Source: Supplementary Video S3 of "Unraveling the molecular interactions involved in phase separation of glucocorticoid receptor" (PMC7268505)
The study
The authors image the glucocorticoid receptor (GR), a hormone-activated transcription factor, in living cells. In the nucleus of hormone-treated cells it is found both spread through the nucleoplasm and in small bright spots called foci. They ask what these foci are and what interactions they depend on, using chemical treatments, receptor mutants and live imaging.

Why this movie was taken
It belongs to the single-particle tracking experiments on foci. Human U2OS osteosarcoma cells transiently express GR fused to GFP (green; brighter means more receptor) and were incubated with the synthetic hormone dexamethasone for 30 min before imaging. One panel shows a region of a nucleus by confocal microscopy. Frames were taken every 0.331 s for 5.5 min; the file holds fewer distinct frames than that implies, and no clock is printed. Scale bar 2 µm. The matching figure refers to nucleoli, but nothing is labelled in the frames.

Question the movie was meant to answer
Do GR foci move within the nucleus, how far, and does their motion differ from one focus to another?

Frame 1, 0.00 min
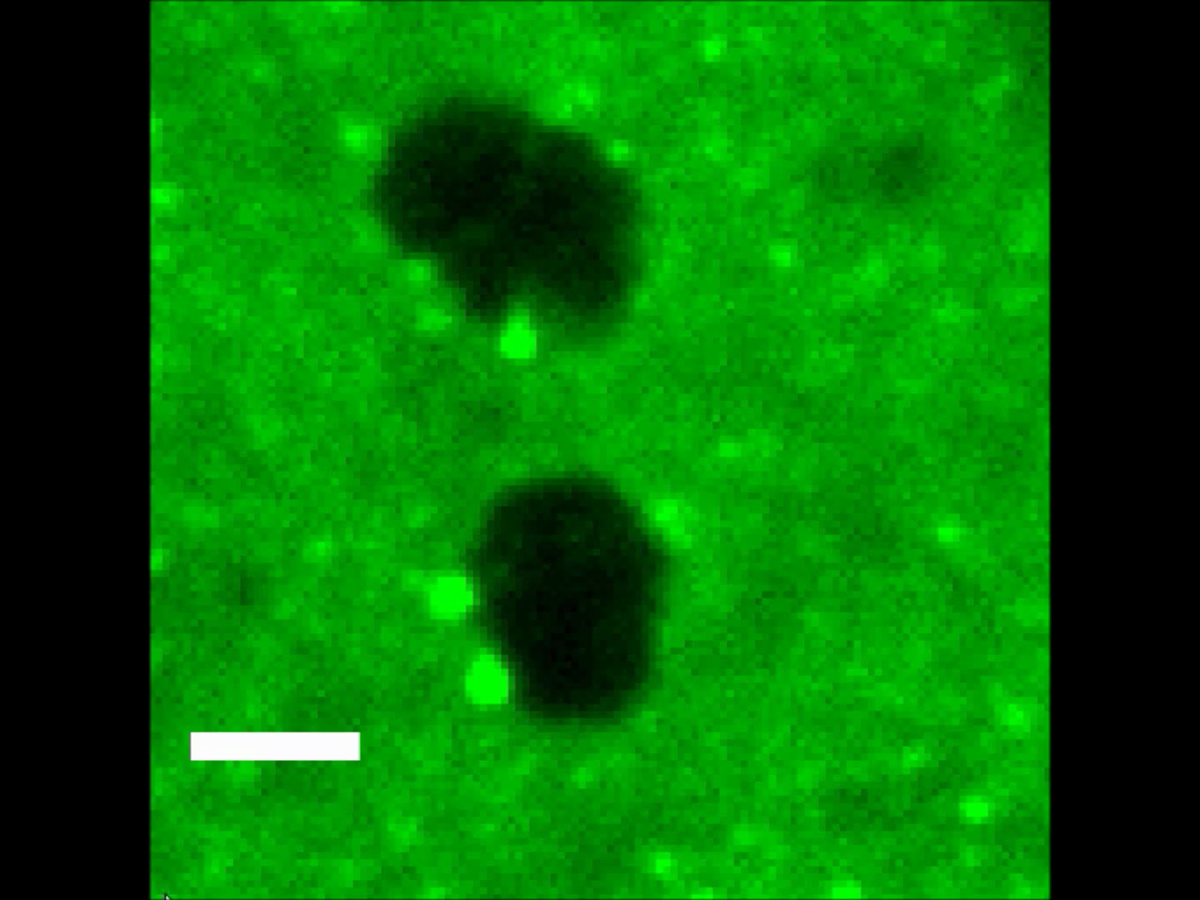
The glucocorticoid receptor (GR) waits in the cytoplasm bound to chaperones until hormone enters its ligand pocket; it then moves into the nucleus, where it binds DNA response elements for seconds at a time and recruits coregulators. That is known from other work. Here, after 30 min of dexamethasone, GR-GFP already fills the nucleoplasm of this U2OS cell, as expected for activated receptor.

Two compartments 2–3 µm across hold almost no receptor. They are most likely nucleoli, whose dense, ribosome-building interior excludes GR, though no nucleolar marker confirms this. Within the nucleoplasm the receptor is uneven: many faint, small foci are scattered through it, and three much brighter ones, roughly half a micrometre across, lie against the nucleolar borders, two beside one nucleolus and one in a notch of the other. Several weaker foci also line these edges. Perinucleolar chromatin may anchor them, but a single frame cannot separate attachment from chance contact.

The tracking will test how foci are held. A focus tied to chromatin should jiggle within a small confined zone, whereas a free condensate should wander further, slowed by crowding. The nucleoli serve as landmarks for separating focus motion from drift or rotation of the whole nucleus.

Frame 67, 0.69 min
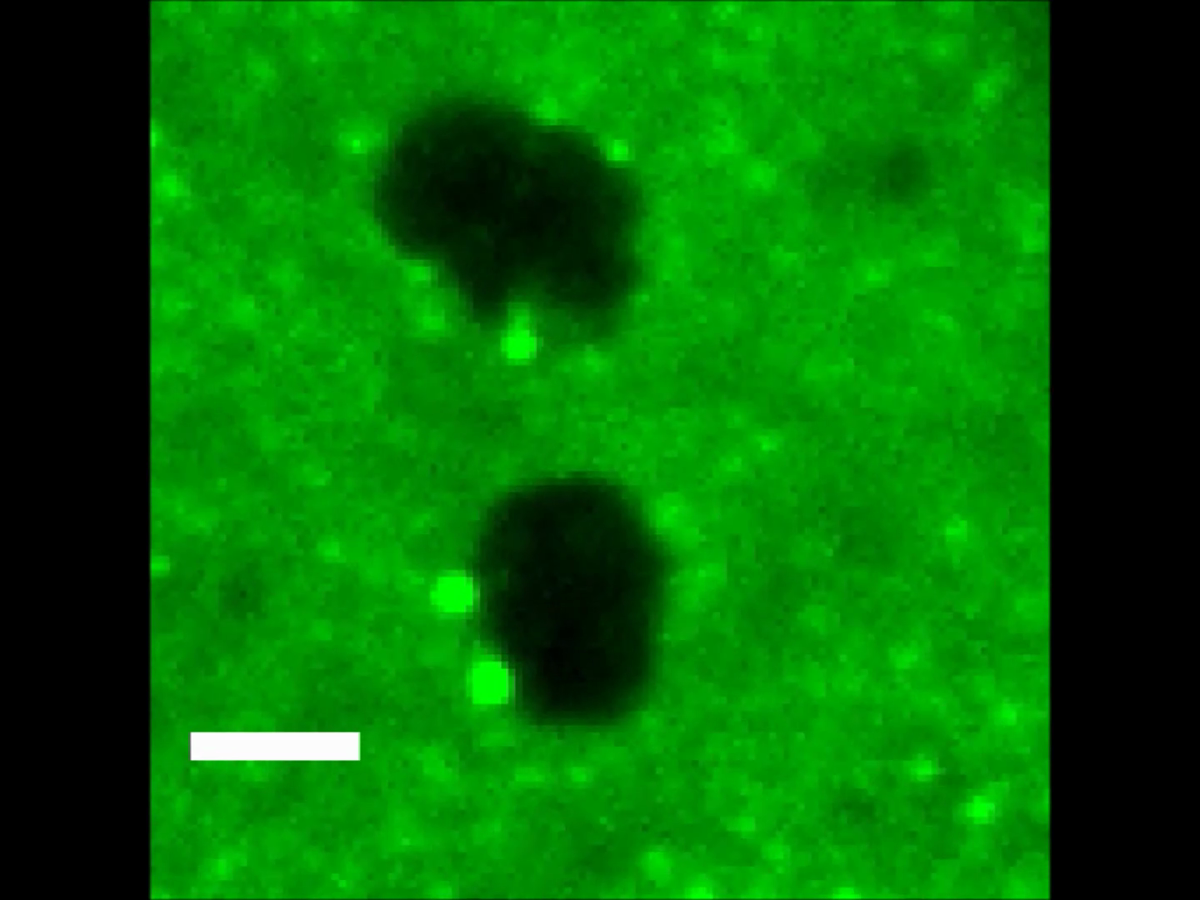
The large GR foci stay tethered in place while part of the population of faint ones around them rearranges. Each of the three bright foci has shifted by less than about 0.1 µm, well under its own width, and keeps its place against the nucleolus. Staying put favours anchoring, probably to perinucleolar chromatin, over free wandering, though size and crowding alone would also slow such large bodies.

The weaker foci behave less uniformly. One on the far side of the lower nucleolus from its two large foci is compact at first, then loses much of its brightness between about 0.6 and 0.69 min while a faint patch forms just beside it. One low in the open nucleoplasm persists almost in place, and others dim or appear. Receptor may be leaving and joining small clusters, or foci may be moving through the thin optical section; one plane cannot distinguish these.

The opening picture is simply held until about 0.54 min, and the first new picture resembles it as closely as any two neighbouring pictures resemble each other. The hold therefore says nothing about mobility, and the changes reported here fall within roughly the last ten seconds.

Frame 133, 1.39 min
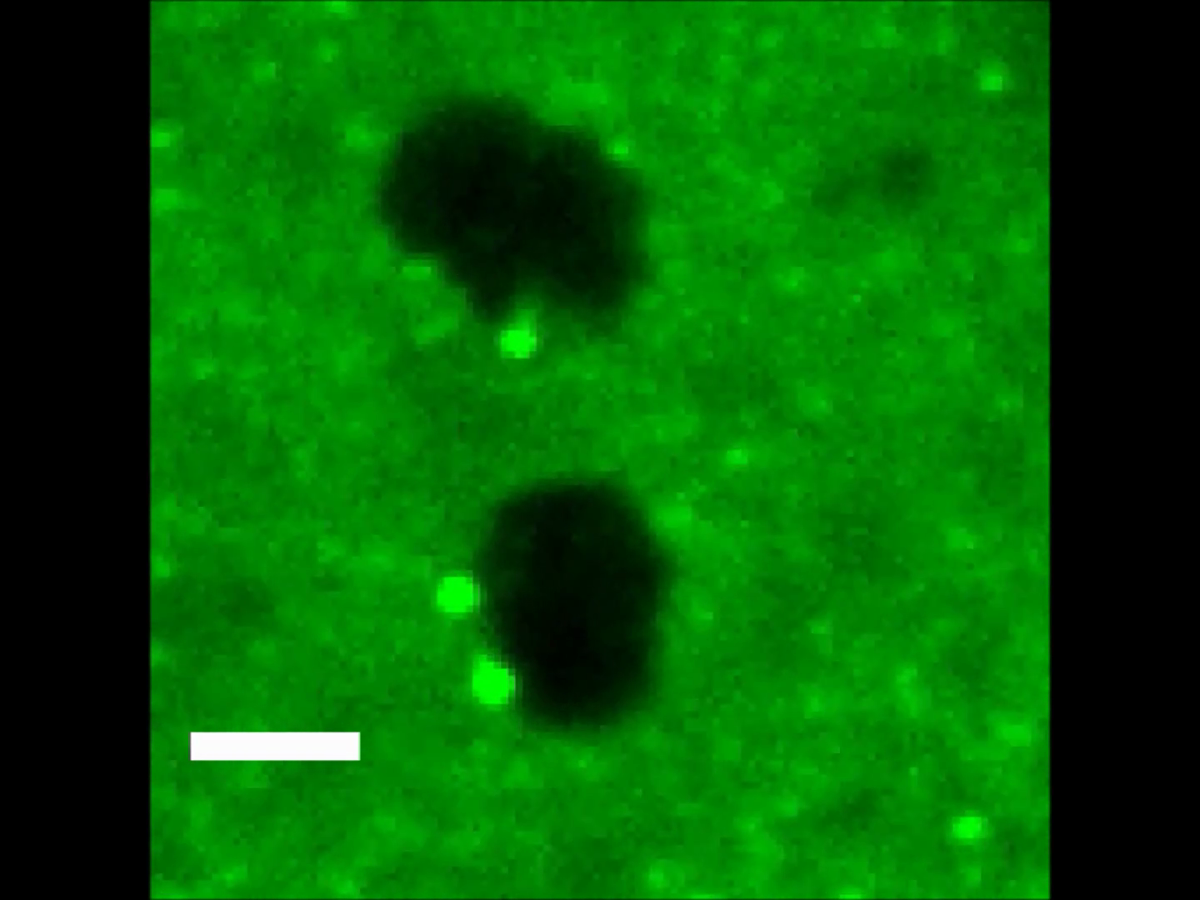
GR foci now show clearly different mobilities within one nucleus. The three large perinucleolar foci stay put, and most of their shift, about 0.05 µm or less, is of the same size as that of the nucleoli, which fits a shared attachment or confinement. A smaller, bright focus in the open nucleoplasm, far from either nucleolus, instead travels about 0.25 µm in small successive steps. The nucleoli barely move relative to each other, so nuclear drift or rotation cannot explain this displacement.

Such a step size does not require active transport. Chromatin loci in other cells wander comparable distances, so this focus may ride on looser chromatin or diffuse slowly through the crowded nucleoplasm.

A weaker neighbour of the mobile focus fades out by about 1.0 min, while other faint foci flicker near the same positions, perhaps as GR clusters exchange receptor or leave the focal plane. The nucleoplasm also dims slightly, probably from bleaching, which makes weak foci harder to follow.

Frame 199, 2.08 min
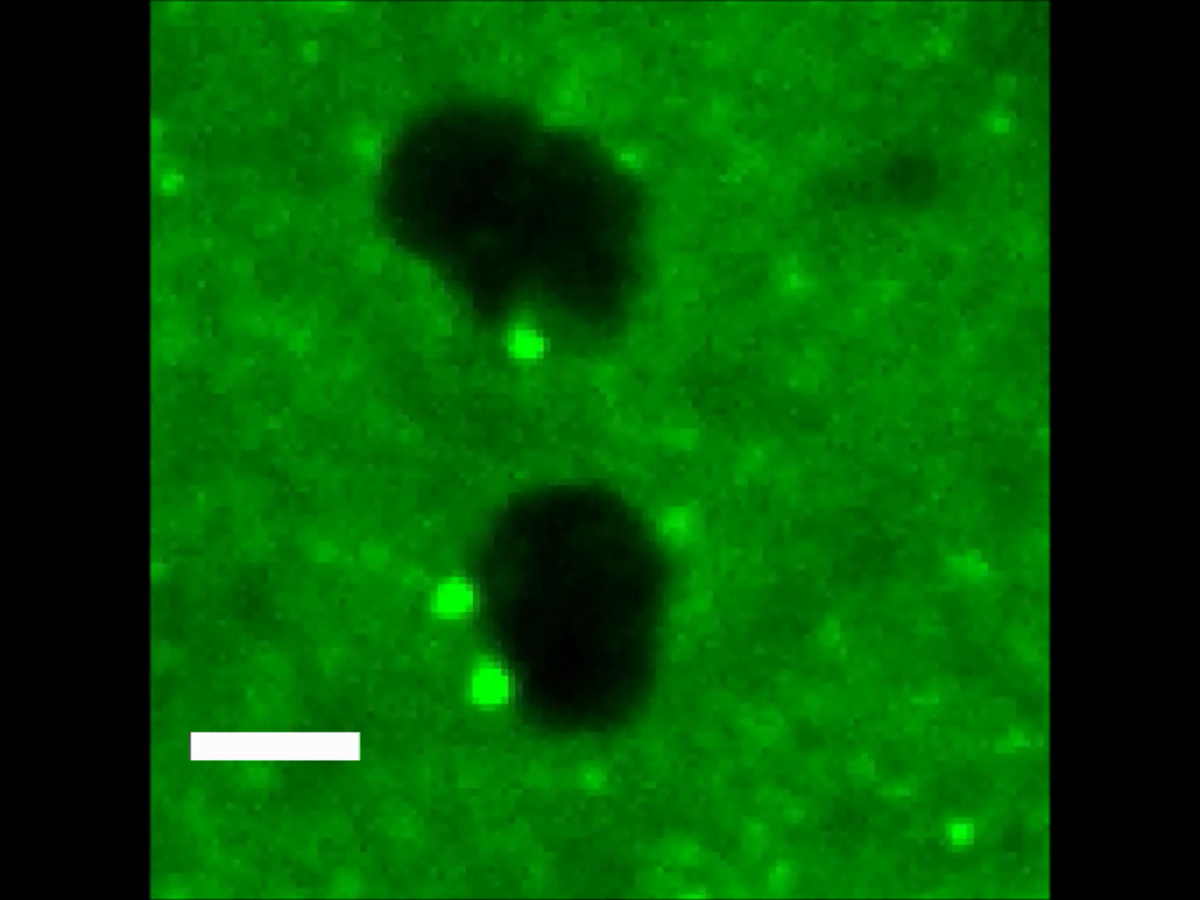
Confinement still marks the large perinucleolar GR foci. They shift back and forth by about 0.1 µm without leaving their places beside the nucleoli, which fits a tether to surrounding chromatin. The focus low in the open nucleoplasm, which travelled about 0.25 µm in the previous interval, now covers only about 0.1 µm. A quiet half minute does not show that it is tethered, since a slowly diffusing body also pauses by chance.

Another nucleoplasmic focus, beyond the upper nucleolus, stays nearly still until about 1.86 min, is hardly visible for a few seconds, and a focus is then seen 0.4 µm away from about 1.94 min and remains there. This may be a brief release or a shift of the chromatin carrying it, but the gap means one focus could also have faded while another entered the plane.

Receptor briefly concentrates at one nucleolar edge. The focus on the far side of the lower nucleolus from its two large foci, diffuse at the start of the interval, tightens from about 1.78 min, peaks near 1.88 min at almost twice the nucleoplasmic signal, and is diffuse again by 1.95 min. A weak focus bordering the upper nucleolus fades. GR is probably gathering and dispersing locally, though movement through the optical section could look the same.

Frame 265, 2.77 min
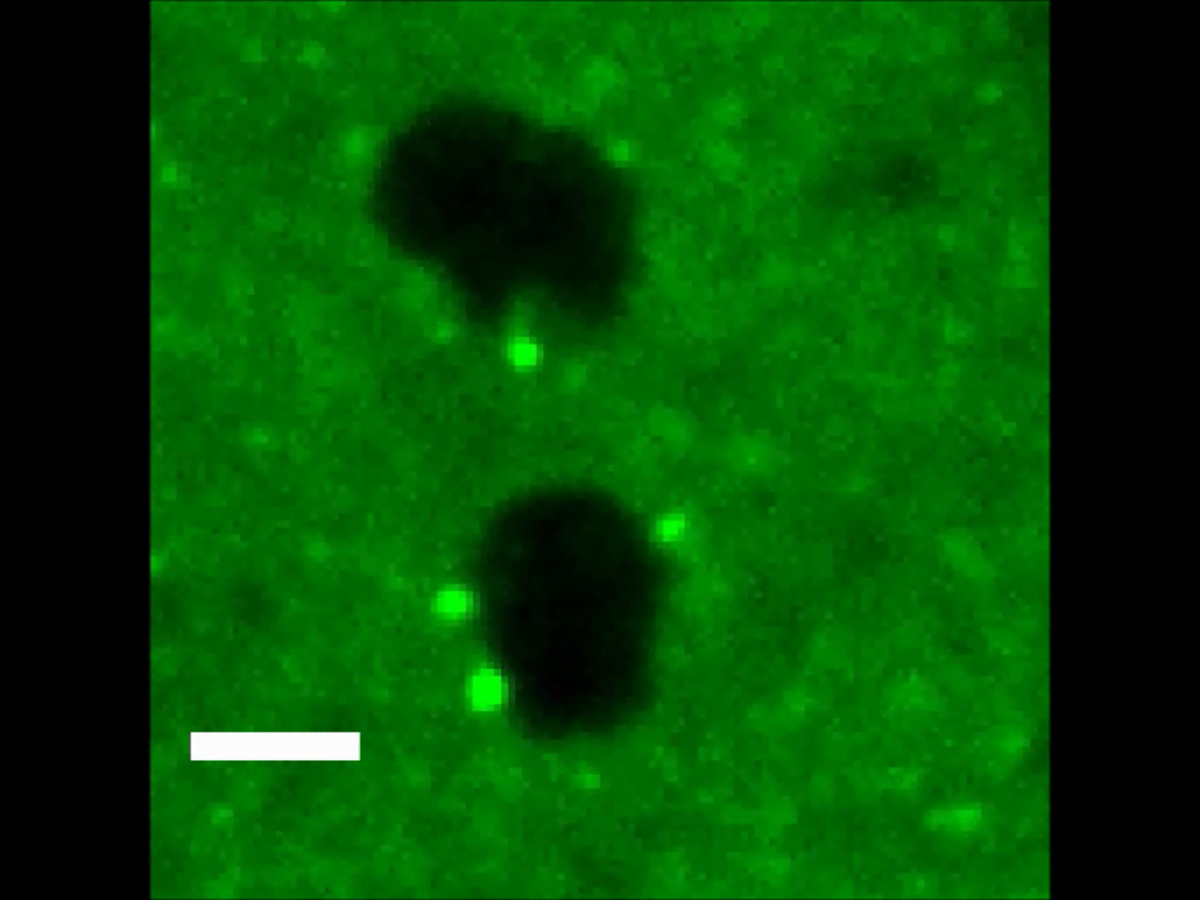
Receptor gathers again at the edge of the lower nucleolus while some foci in the open nucleoplasm lose compactness. Across the lower nucleolus from its two large foci, the edge focus is weak through most of the interval, then strengthens and tightens from about 2.55 min to just over twice the nucleoplasmic signal at 2.77 min. Its site hardly moves, so this is either renewed accumulation at one place or a return into the optical plane.

The bright focus low in the open nucleoplasm stays compact until about 2.42 min, then dims and stretches to roughly 0.6 µm long as its centre ends nearly 0.2 µm from where it began. Another in the open nucleoplasm beside the upper nucleolus fluctuates, elongates at 2.54 min and is lost by 2.77 min. Receptor may be dispersing as the underlying chromatin shifts, but tilting or leaving the optical plane, or overlap with a neighbouring focus, could look the same. Whether the large foci hold their receptor better cannot be judged, because their signal is at or near the display ceiling.

The two large foci beside the lower nucleolus move about 0.05–0.1 µm, largely along with it. The focus at the upper notch instead edges about 0.1 µm outward while its nucleolus shifts slightly the other way, suggesting a tether to neighbouring chromatin rather than to the nucleolar surface itself.

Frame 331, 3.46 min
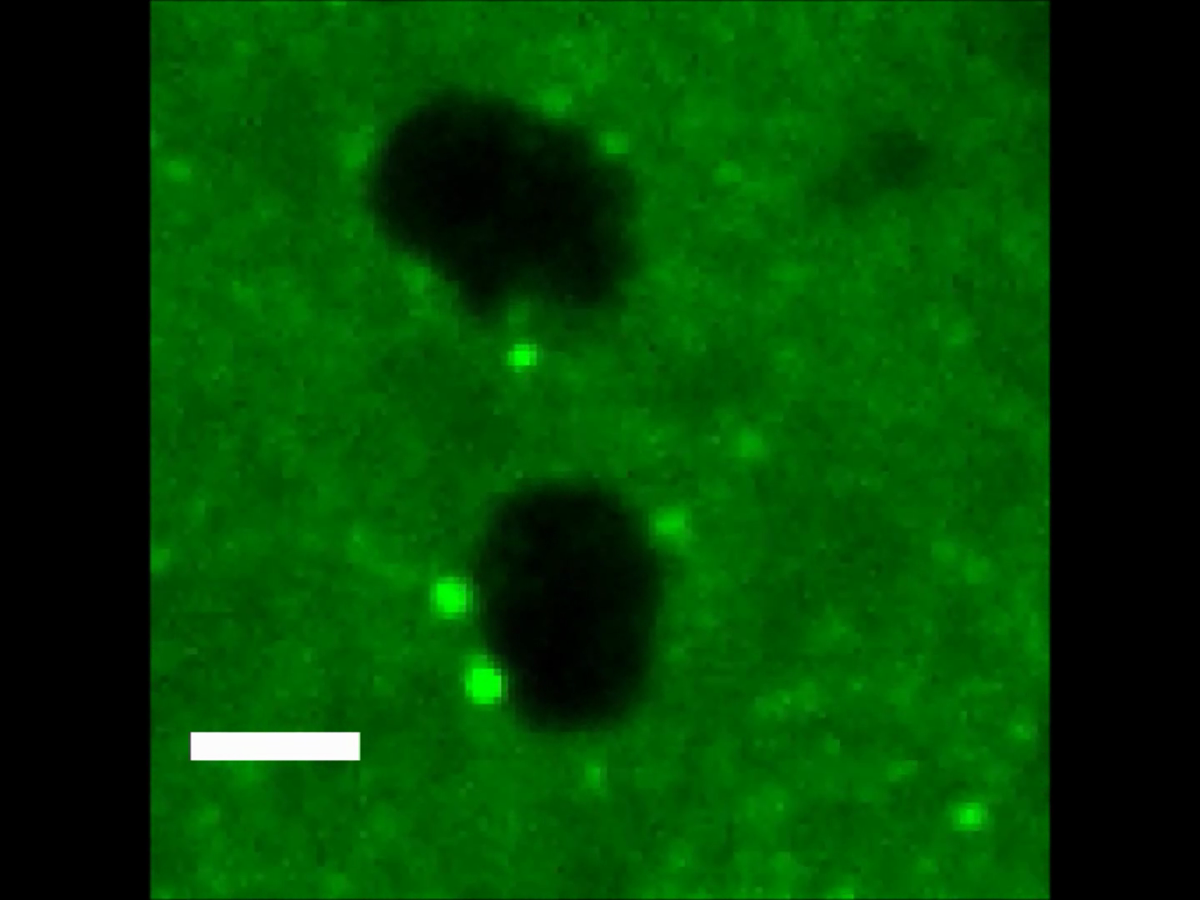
The large GR foci remain confined, but they do not all follow the same structure. The pair beside the lower nucleolus shifts by up to about 0.1 µm together with it. The notch focus instead ends further from the upper nucleolus, by roughly 0.1 µm, mainly because that nucleolus shifts away. This strengthens the case for a tether to neighbouring chromatin. The notch focus looks smaller by 3.46 min, but it keeps about 2.3–2.5 times the nucleoplasmic signal once it is below the display ceiling, so fluorophore bleaching explains the change and no receptor loss is shown.

The stretched focus low in the open nucleoplasm is mostly compact again from 2.89 min, flickers, and ends bright about 0.1 µm away, so my earlier suggestion of dispersal is weakened; a tilt, focus change or brief overlap fits better. Across the lower nucleolus, the other focus turns more diffuse again by 3.00 min without leaving its place, so receptor probably exchanges at a persistent site, although axial motion could look similar. A weak focus emerges on the upper nucleolar edge from about 3.2 min.

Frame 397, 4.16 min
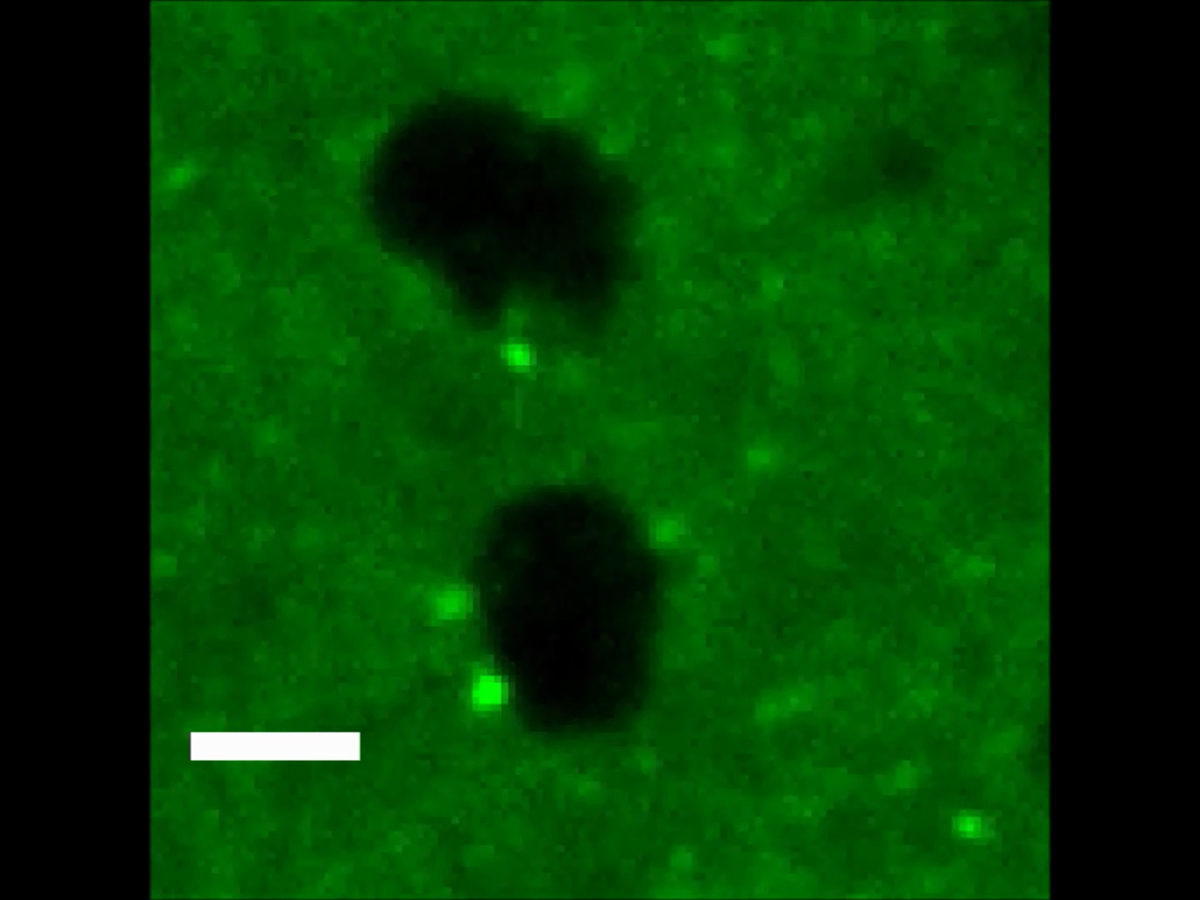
One large GR focus abruptly loses much of its signal without leaving its place, so being anchored does not guarantee a stable receptor content. Of the pair beside the lower nucleolus, the one further from the nucleolar edge falls from at least 2.6 to about 2.1 times the nucleoplasmic signal between roughly 3.76 and 3.83 min, a few seconds, and stays near that level. The notch focus keeps about 2.5 times the nucleoplasmic signal across the same seconds, and the nucleoplasm hardly changes, so neither bleaching nor a focus shift of the whole nucleus is the main cause. The other member of the pair, about 1.1 µm away, also remains bright, but it is still at the display ceiling and is the weaker comparison. GR may have left faster than it was replaced, or this focus may have moved partly out of the optical plane; this view cannot decide.

Confinement persists: both members of the pair shift by only about 0.1 µm, roughly along with their nucleolus, and the low nucleoplasmic focus stays compact and moves a similar distance. The notch focus barely moves while the adjacent nucleolar edge comes back toward it, so part of their earlier separation was reversible nucleolar motion or shape change.

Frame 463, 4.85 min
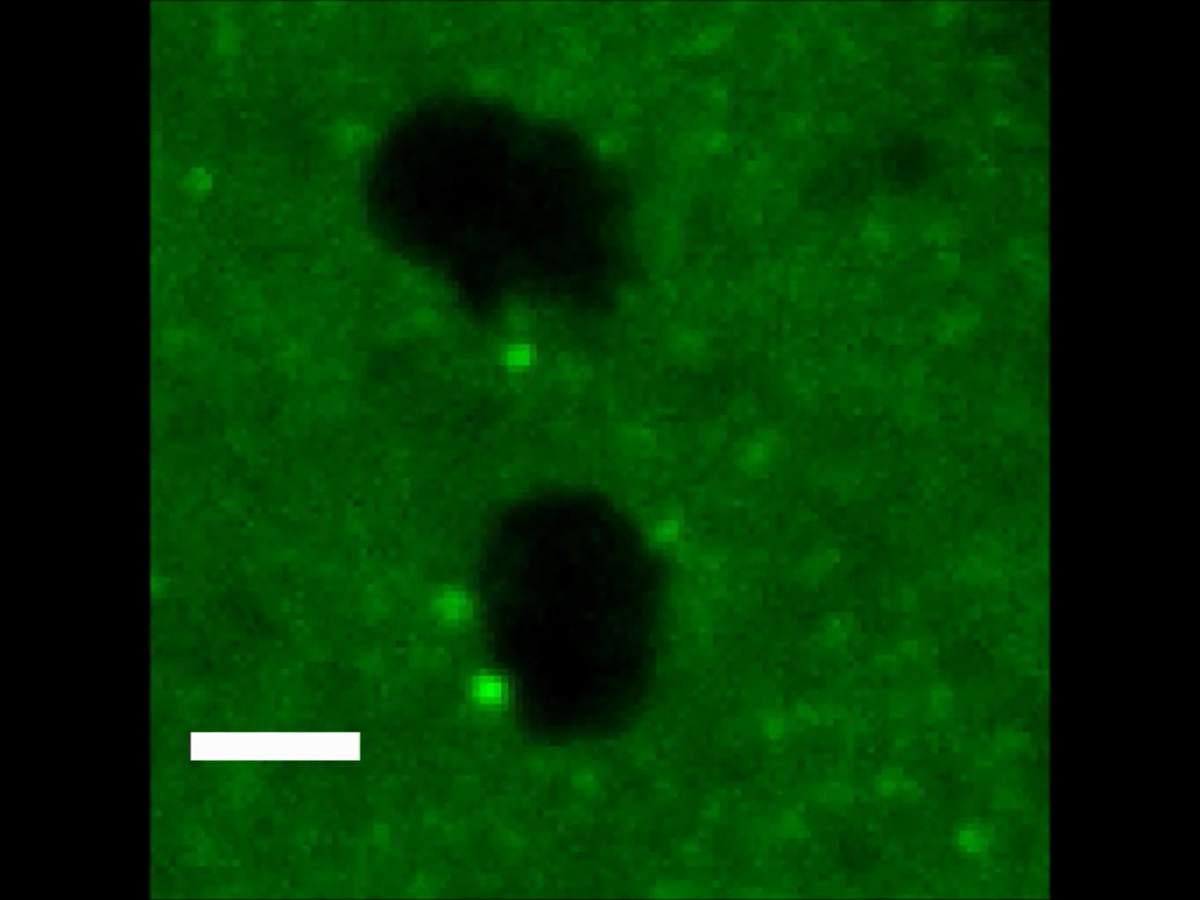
Small nucleoplasmic GR foci keep moving and fading while the large perinucleolar ones stay confined. The pair beside the lower nucleolus and the notch focus end within about 0.05 µm of where they began. The low nucleoplasmic focus instead shifts almost 0.2 µm, mostly between 4.39 and 4.50 min, then remains near its new position, dimmer than before. Another small focus, to the side of the upper nucleolus, wavers in place, then moves about 0.2 µm at the end. The nucleoli barely shift, so these movements are local, perhaps from chromatin hopping between confined positions.

Beyond the lower nucleolus, an elongated patch about 0.7 µm long becomes a compact focus by 4.39–4.50 min, then fades. Between the nucleolar levels, another focus blurs away by 4.50 min and returns near the same site by 4.85 min. Receptor may reassemble at preferred chromatin sites, although axial motion could also explain this.

The weakened large focus brightens for a few seconds near 4.5 min, from about 2.1 to 2.4 times the nucleoplasmic signal, then falls back to about 2.0 by 4.6 min. The notch focus rises and falls slightly with it, so part of this is probably a small shared focus shift. The weakened state is therefore lasting but not constant, and some of its missing signal may simply lie out of the plane.

